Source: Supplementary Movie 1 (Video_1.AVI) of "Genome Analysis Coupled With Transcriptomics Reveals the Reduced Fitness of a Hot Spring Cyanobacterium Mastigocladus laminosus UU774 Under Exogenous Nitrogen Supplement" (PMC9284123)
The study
The authors sequenced the genome of Mastigocladus laminosus UU774, a filamentous, heterocyst-forming cyanobacterium isolated from the Taptapani hot spring in eastern India. They compared gene expression in cultures kept with or without a nitrogen source (N+ and N–), during starvation, and after heat stress, and also looked at the cultures by light microscopy.

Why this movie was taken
It accompanies the part of the study on genes for movement, as a direct look at live filaments from an N– culture (the paper's N– medium is BG11 without sodium nitrate; routine liquid cultures were kept at 25 °C in a 16 h light/8 h dark cycle). Single-panel, time-lapse, transmitted-light view at 100X; no fluorescent marker or stain is mentioned. The file has 31 frames. Frame interval, total duration, scale, age of the culture and temperature during filming are not given, and no clock or scale bar is visible in the frames supplied. No N+ movie is described in the caption.

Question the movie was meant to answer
Do UU774 filaments grown without added nitrogen change position over time, and if so, which ones and in what way?

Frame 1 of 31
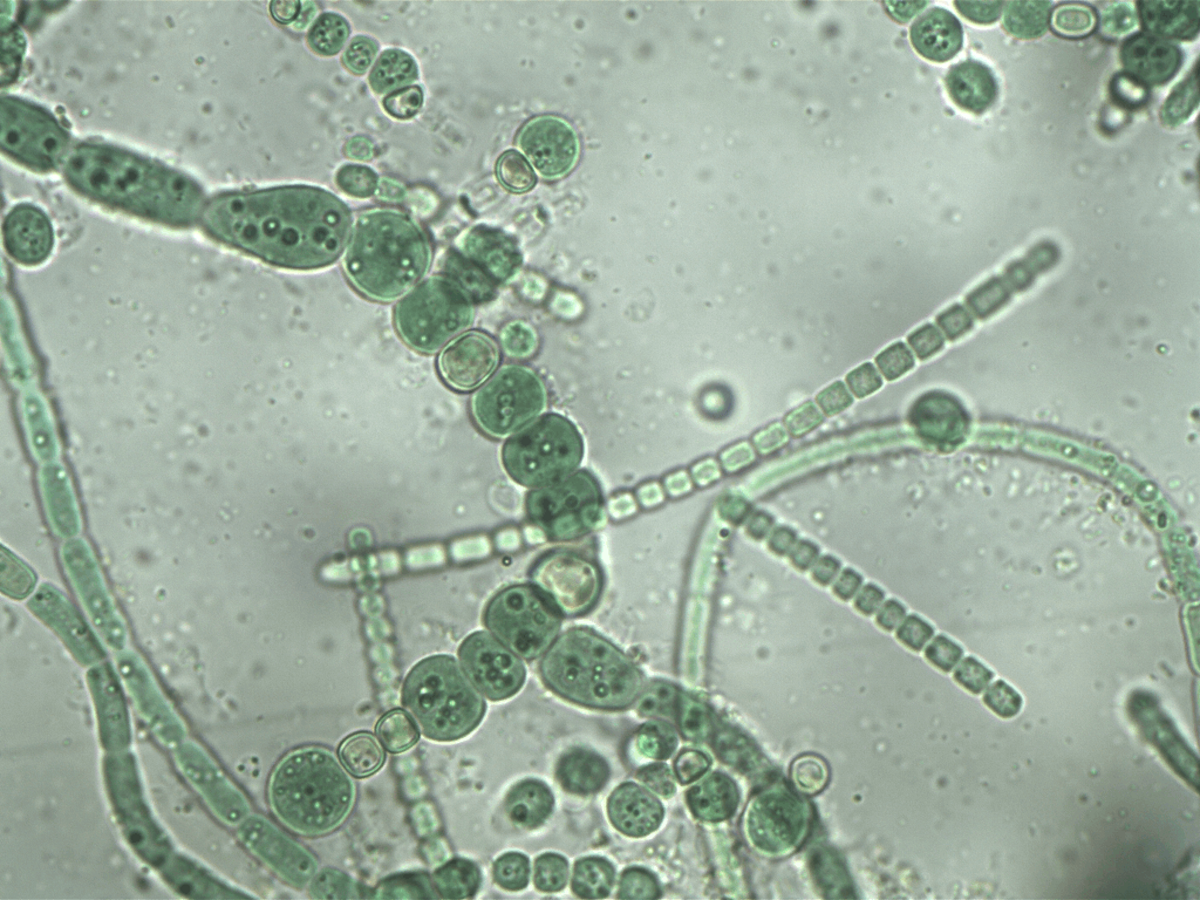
The culture is a multicellular cyanobacterium in which cells of one genome take on different jobs. Wide, older filaments carry swollen, pigmented, granule-filled vegetative cells that photosynthesise; the granules are probably stored reserves, though nothing here identifies them. Between or beside these cells sit paler, thick-walled cells with little granulation, which fit heterocysts. In heterocyst-formers generally, such cells keep oxygen out so nitrogenase can fix N2, then trade fixed nitrogen for sugar from their neighbours, which suits this medium without nitrate. Other filaments have long cylindrical cells.

The likely movers are the narrow, fairly straight chains of small, uniform cells without obvious heterocysts. One long chain crosses the wide filament, a shorter one meets the curved filament at its bend, and a third crosses the long chain's end. They resemble hormogonia, the dispersal filaments that in related cyanobacteria such as Nostoc glide using type IV pili and secreted polysaccharide. However, Mastigocladus also makes true branches, often narrower than the parent filament, so the short chain could still be attached at the bend.

A single frame cannot show motion. The test is whether these chains travel along their own axes while the wide filaments stay put; drifting fluid would carry loose cells and debris too.

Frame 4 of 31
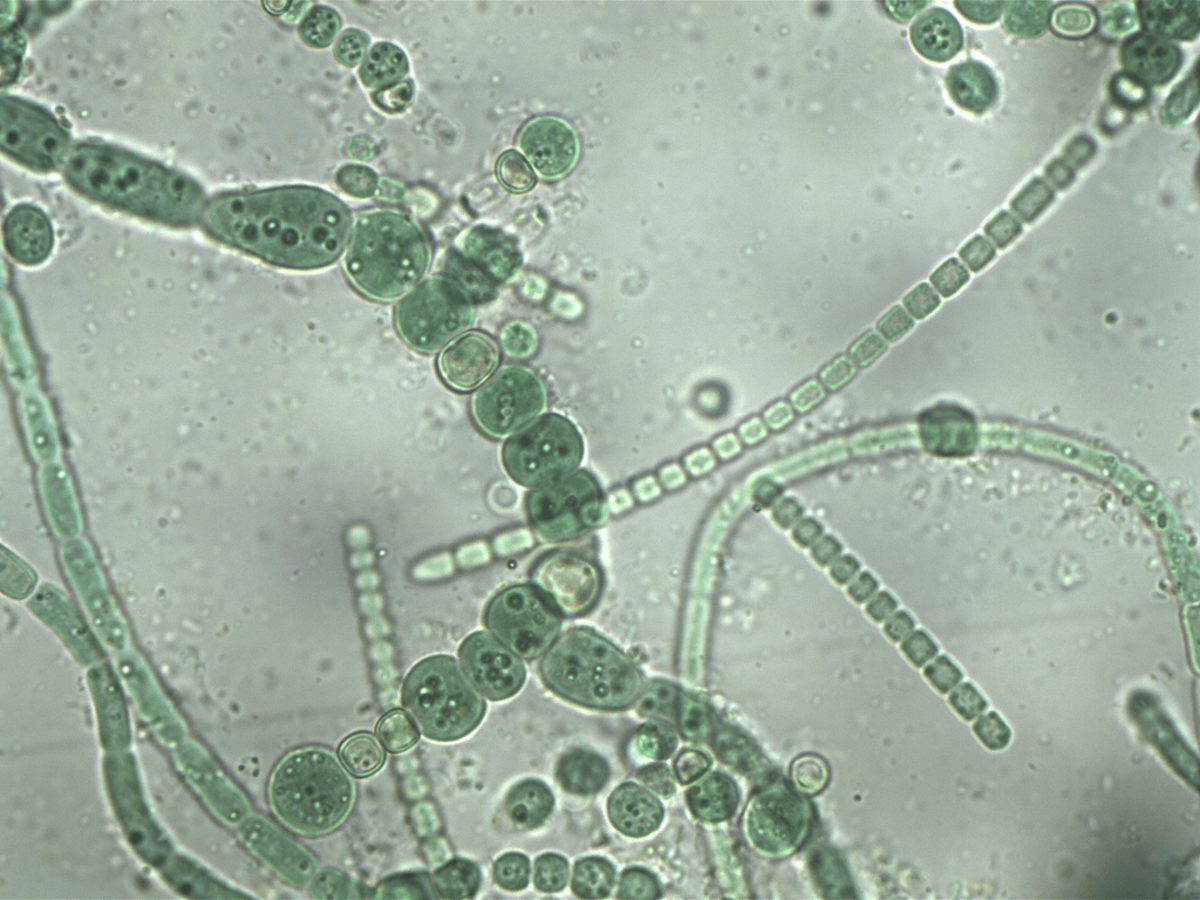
The long narrow chain is gliding: it travels along its own axis, tapered tail last, by about three cell lengths. Its tail has drawn clear of the third chain while its leading end has advanced and swung to a steeper path. A distinctively long cell keeps its place near the front, so the whole chain moved rather than growing at its tip. The steps are uneven and the largest comes last, though without a frame interval this need not mean faster gliding.

The wide filament stays put and the nearby round body barely moves, while a free chain ending in a probable heterocyst, on the wide filament's far side, draws back about a quarter of a cell the opposite way. That argues against one shared flow. Hormogonium-like gliding, probably with pili pulling against surface slime, fits best, but neither is visible. The third chain's free end flexes by up to about half a cell while the long chain crosses it, then returns and changes focus once the tail leaves; the two probably touched, and the rest of the third chain held fast.

The short chain mostly pivots, its upper end sliding along the curved filament as its lower end swings the opposite way. This makes my earlier suggestion of a branch fixed at the bend unlikely. A granule follows the sliding end, perhaps stuck in slime. Pivoting alone could be passive, so its own motility remains unproven.

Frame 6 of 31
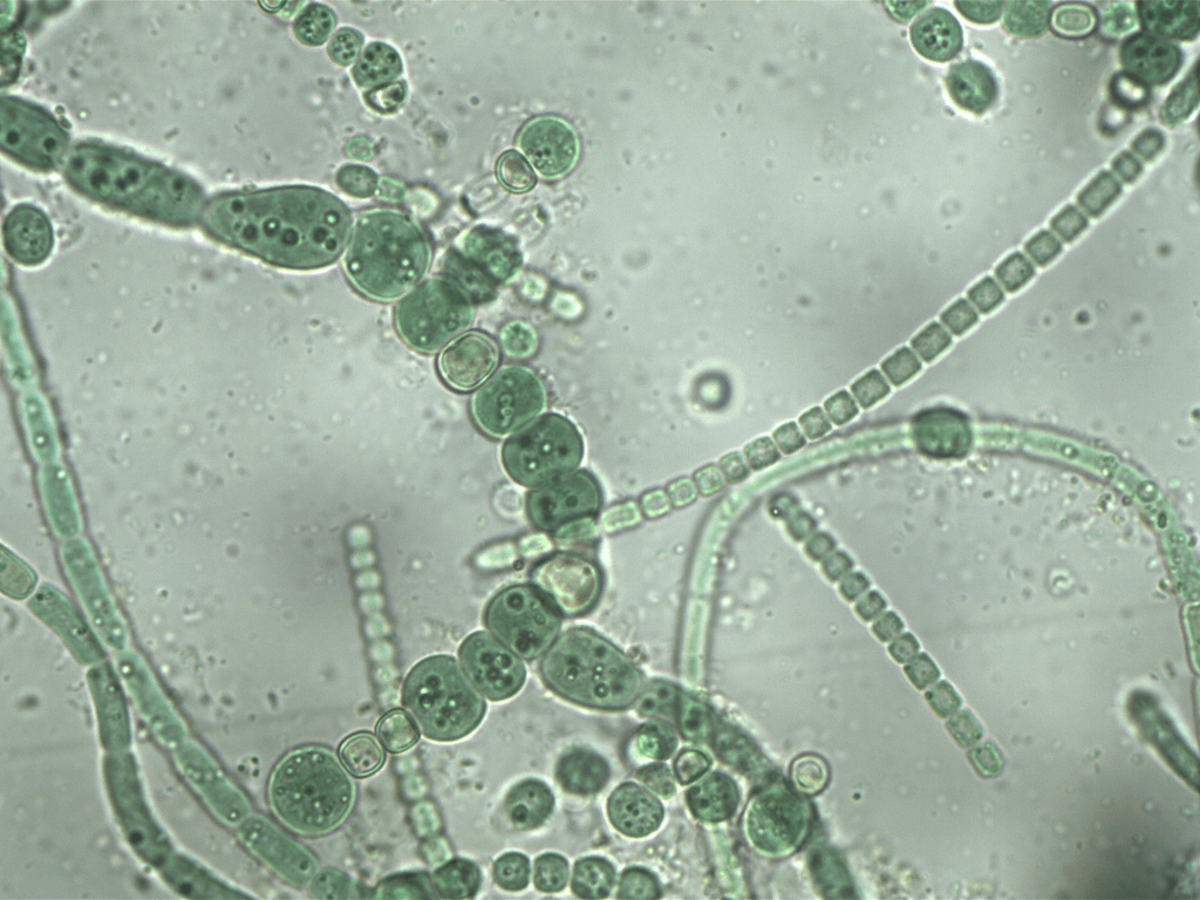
The long chain keeps gliding in the same direction, its tail advancing about two cell lengths in similar steps, so roughly two more cells have passed the wide filament. Its front now swings sideways too: the leading end skirts the rounded cells it was approaching and the middle sags toward the curved filament. Gliding force spread along a flexible chain, with drag or contact at the crossing and perhaps at those cells, could bend it this way. Its darker cells probably reflect a change in focal depth, not pigment.

The short chain now slips lengthwise as well as pivoting, mostly late in the interval. Its upper end draws off the curved filament by about two-thirds of a cell length, granule still attached, which confirms it is free. That strengthens the case for active gliding, though a nudge or local fluid movement remains possible.

A loose particle beside the long chain shifts the opposite way, and the wide filaments and third chain barely move, so uniform flow is unlikely.

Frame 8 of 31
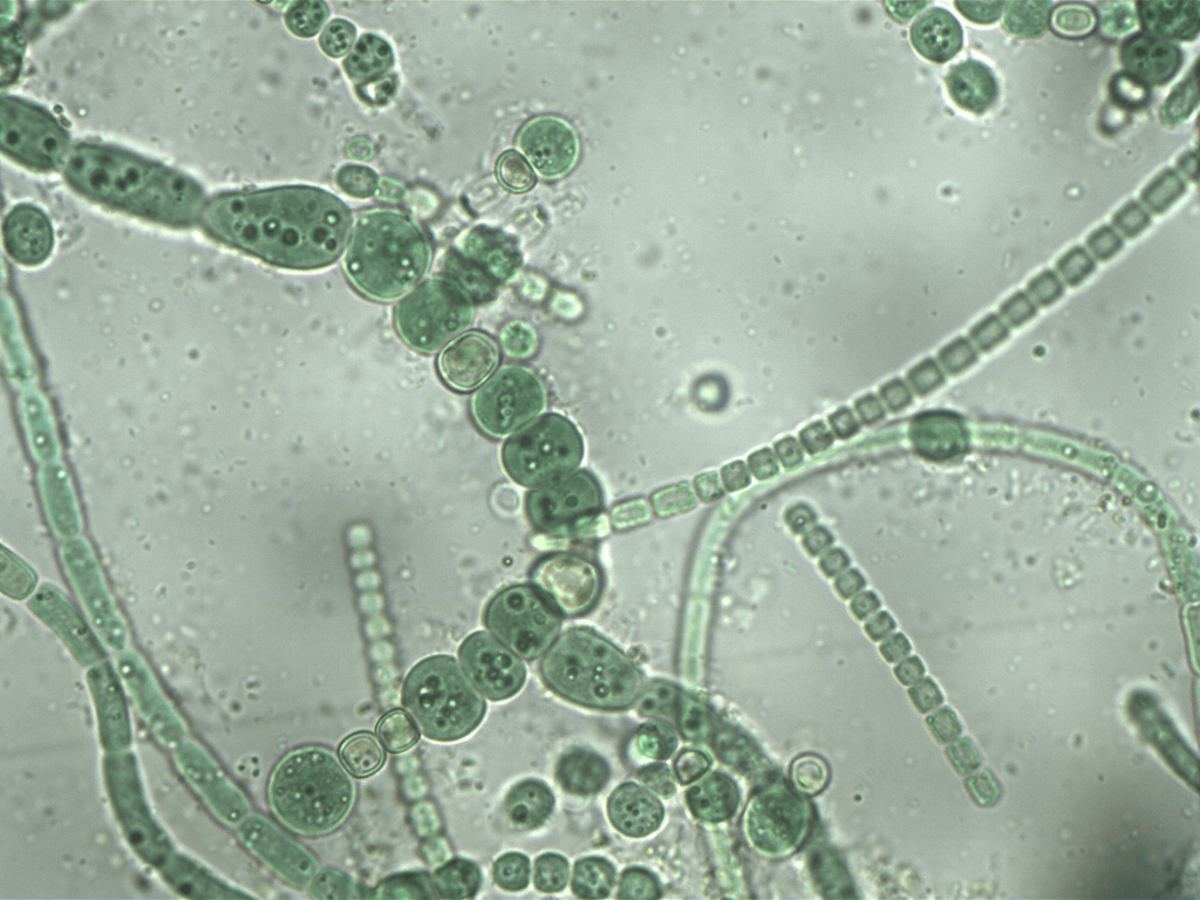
The long chain keeps gliding at about one cell length per frame. Its tapered tail cell has only now slid onto the wide filament, which stays put, so the chain slides over or under it without being attached. Its leading end has left the view. The distinctively long cell moves mainly forward but also sideways, so the body still swings toward the curved filament and nears a round cell lying on that filament. That round cell has itself shifted partly across the filament since the start, while the filament kept its course, so it is probably a separate cell. The swing suggests gliding force plus sideways deflection, probably from the leading end being steered or obstructed, though surface slime could also guide it.

The short chain moves lengthwise in both steps, by roughly two-thirds of a cell overall, away from the curved filament, while pivoting a little further. Its granule stays with the trailing end. This continued slip, with the third chain and the small round body still, makes slow active gliding more likely than a single nudge. A loose particle again travels against the long chain, so a shared current does not explain these paths.

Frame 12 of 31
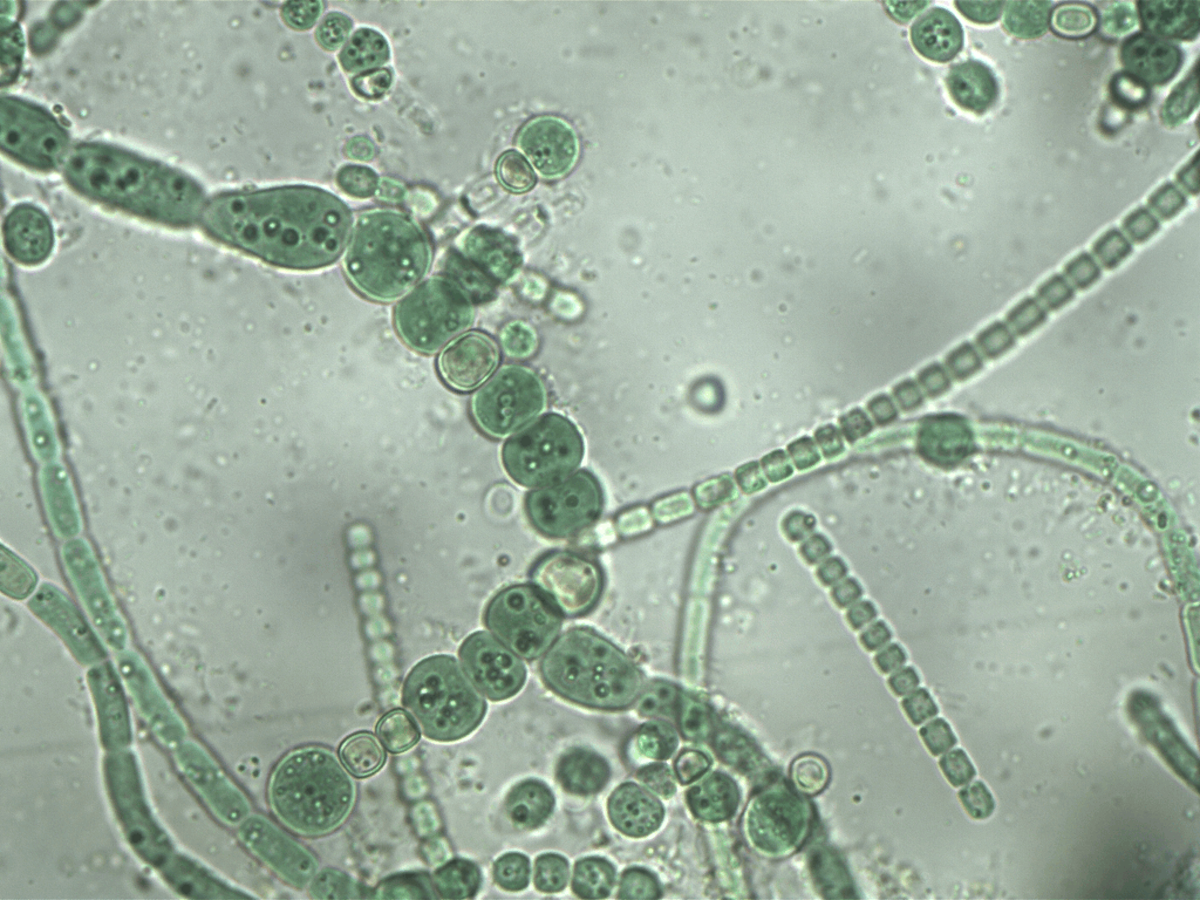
The long chain is still gliding in the same direction but slows steadily. It advances about one and a third cell lengths over four frames, having covered about one cell per frame before, and each step is shorter than the last. Its tail cell is now emerging past the far edge of the wide filament, which stays put. The body keeps settling toward the curved filament and lies along part of it, so added drag or shared slime at that contact may be slowing it. The round cell on that filament shifts slightly away, perhaps nudged by the chain.

The short chain slows too, moving lengthwise by only about a fifth of a cell. The granule shifts from the middle to the side of its end cell. That could mean axial rotation, which accompanies gliding in another filamentous cyanobacterium (PMC12286601), or simply a loosely held particle.

Beyond the wide filament, the free heterocyst-ended chain also slows as it draws back, and a beaded chain comes into view partly broadside, which looks like passive drift. Slowing in all three tracked chains may reflect a common cause, such as uneven frame timing or fading fluid movement on the slide. The short chain's small step adds little evidence that it propels itself.

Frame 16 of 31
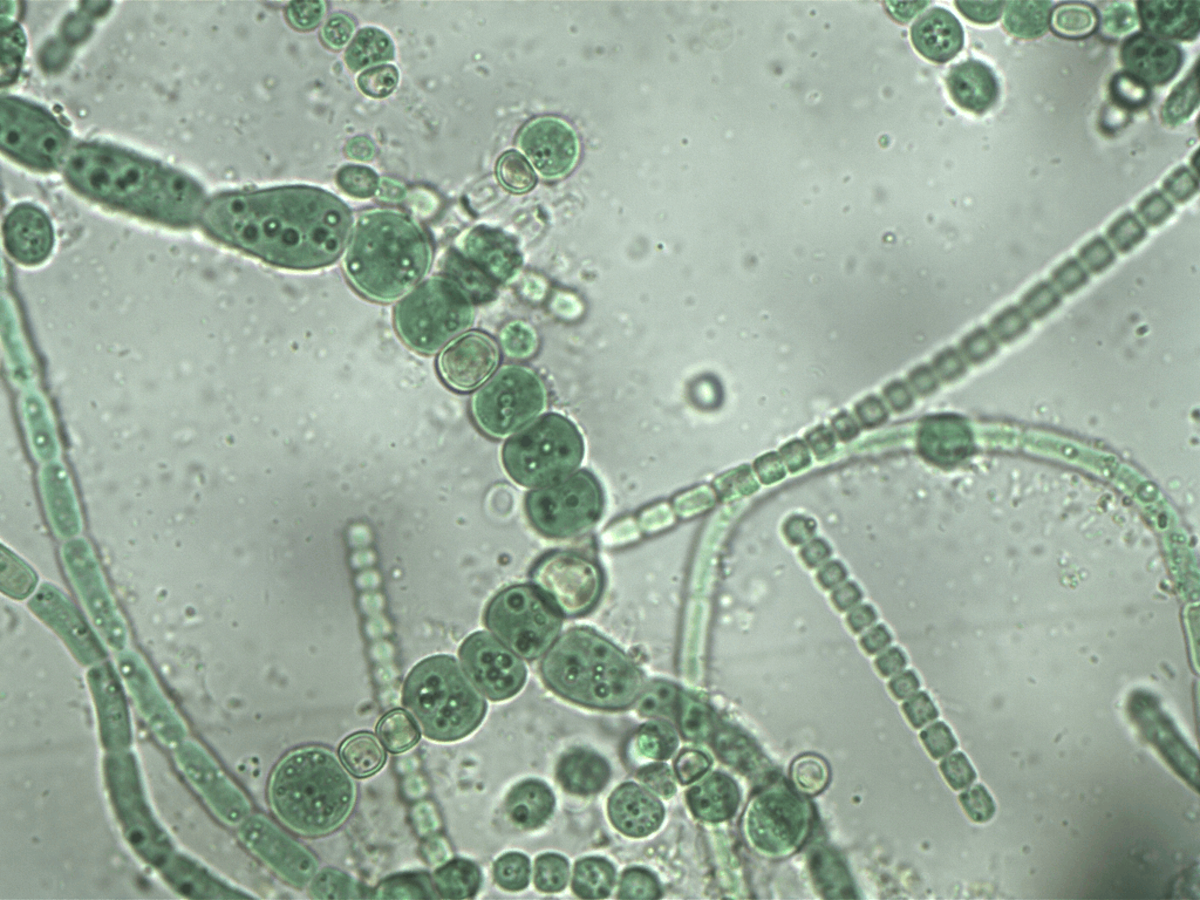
The long chain keeps gliding the same way, covering about two-thirds of a cell length in four frames, against about one and a third before. It hardly moves in the first step, then regains speed, so the earlier slowing was not a simple run-down to a stop. Its tail cell has slipped clear of the wide filament, with the taper it already showed in the open before this crossing; Nostoc hormogonia also have tapered end cells (PMC6495340).

The chain's sideways settling has ended. Its middle lifts slightly from the curved filament, and the round cell on that filament no longer shifts. Contact may still add drag, but nothing here shows the chain pressing harder.

The short chain is almost stationary, moving lengthwise by only about a tenth of a cell. Its granule stays on the same side, so continuing axial rotation gains no support. Beyond the wide filament, the beaded chain keeps drifting mainly sideways and the heterocyst-ended chain creeps back a little. Taken over the whole interval both narrow chains slow in similar proportion, so a shared cause remains possible, but the long chain's late recovery is much larger than anything the short chain shows.

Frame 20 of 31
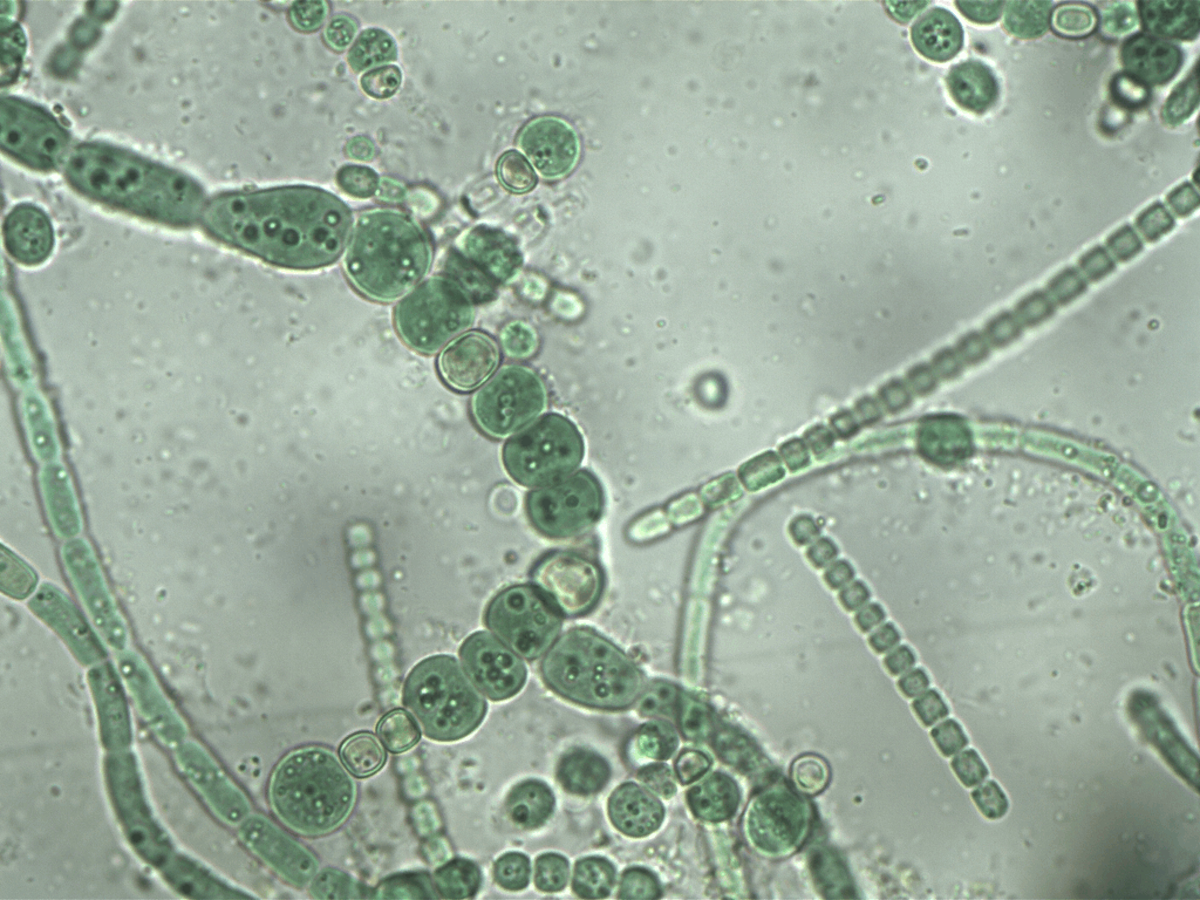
The long chain is still gliding in the same direction and speeds up, covering almost one cell length. It starts slowly, makes two larger steps of about a third of a cell each, then a smaller one. The visible forward part also swings slightly toward the curved filament, straightening the chain, perhaps as force or obstruction changes at the unseen front.

The short chain shifts mainly sideways, with little lengthwise progress. The round body and a loose clump drift slightly the same way, so weak local flow may carry all three; this adds no evidence of self-propulsion. Its granule moves outward to the end cell's edge, reviving axial rolling as a possibility, though it may simply be coming loose.

Since only the long chain regains lengthwise movement while other loose chains creep by a small fraction of a cell, uneven frame timing alone explains the slowing less well. This stretch is good evidence that the long chain propels itself; a changing local drag or propulsive force more likely sets its speed.

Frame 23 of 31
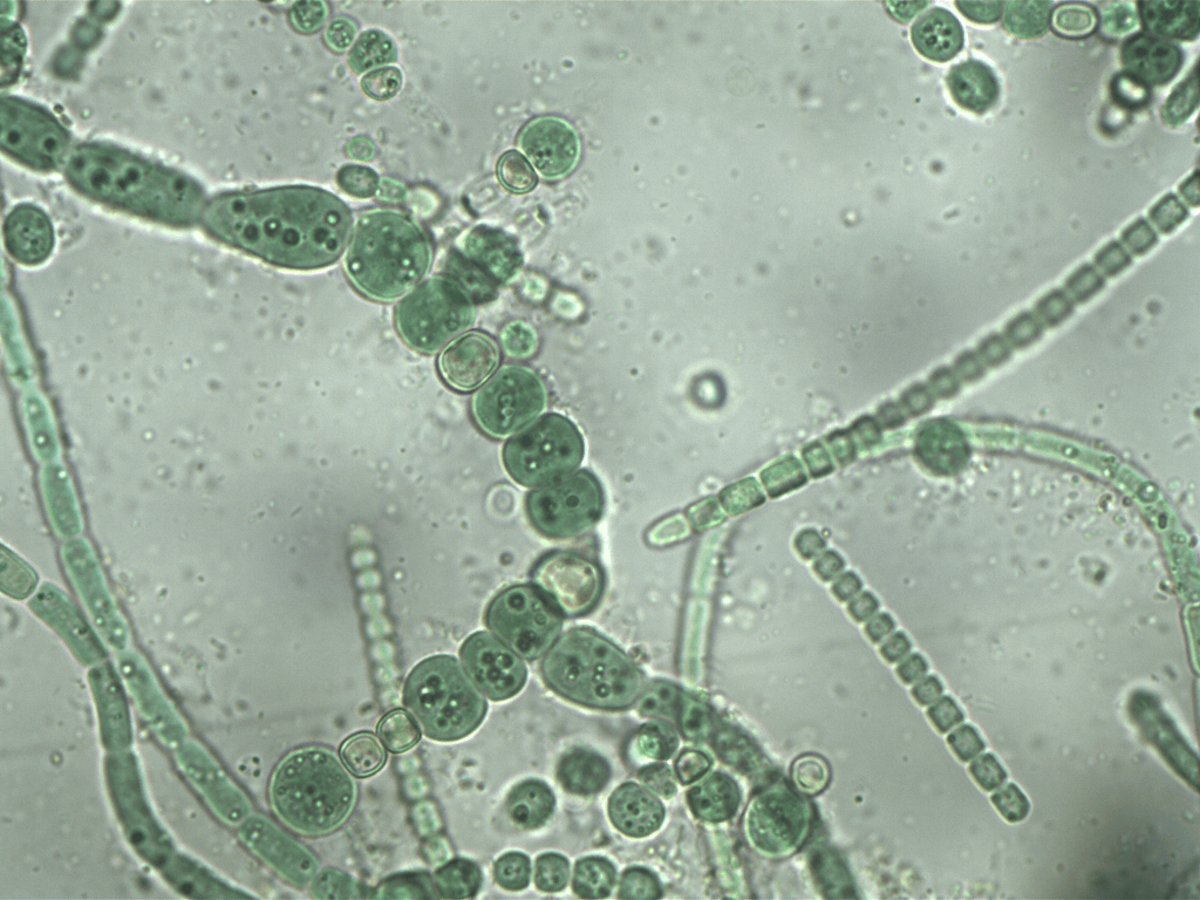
The long chain is still gliding forward, by about half a cell length over three frames, but its motion changes partway. The first step runs along its axis; in the second the tail and middle swing toward the curved filament by about half a cell while advancing less, and in the third the chain almost stops. More of its rear now overlies that filament, and the rear cells come into sharper focus, so the chain has probably changed depth as it settled. The round cell on the curved filament shifts slightly away in that step and its outline turns from flattened to rounder, so it probably rolled or was carried to another depth, perhaps nudged by the chain.

The short chain, nearly still at first, moves about half a cell away from the curved filament and pivots in that same second step, then pauses. Its granule stays with the trailing end.

A loose clump also jumps then, in a different direction. The free chains beyond the wide filament, like the wide filaments and third chain, hold position through that step, so a disturbance local to the curved filament explains it better than a longer gap between frames. The short chain's renewed lengthwise slip fits gliding, but this step cannot prove it.

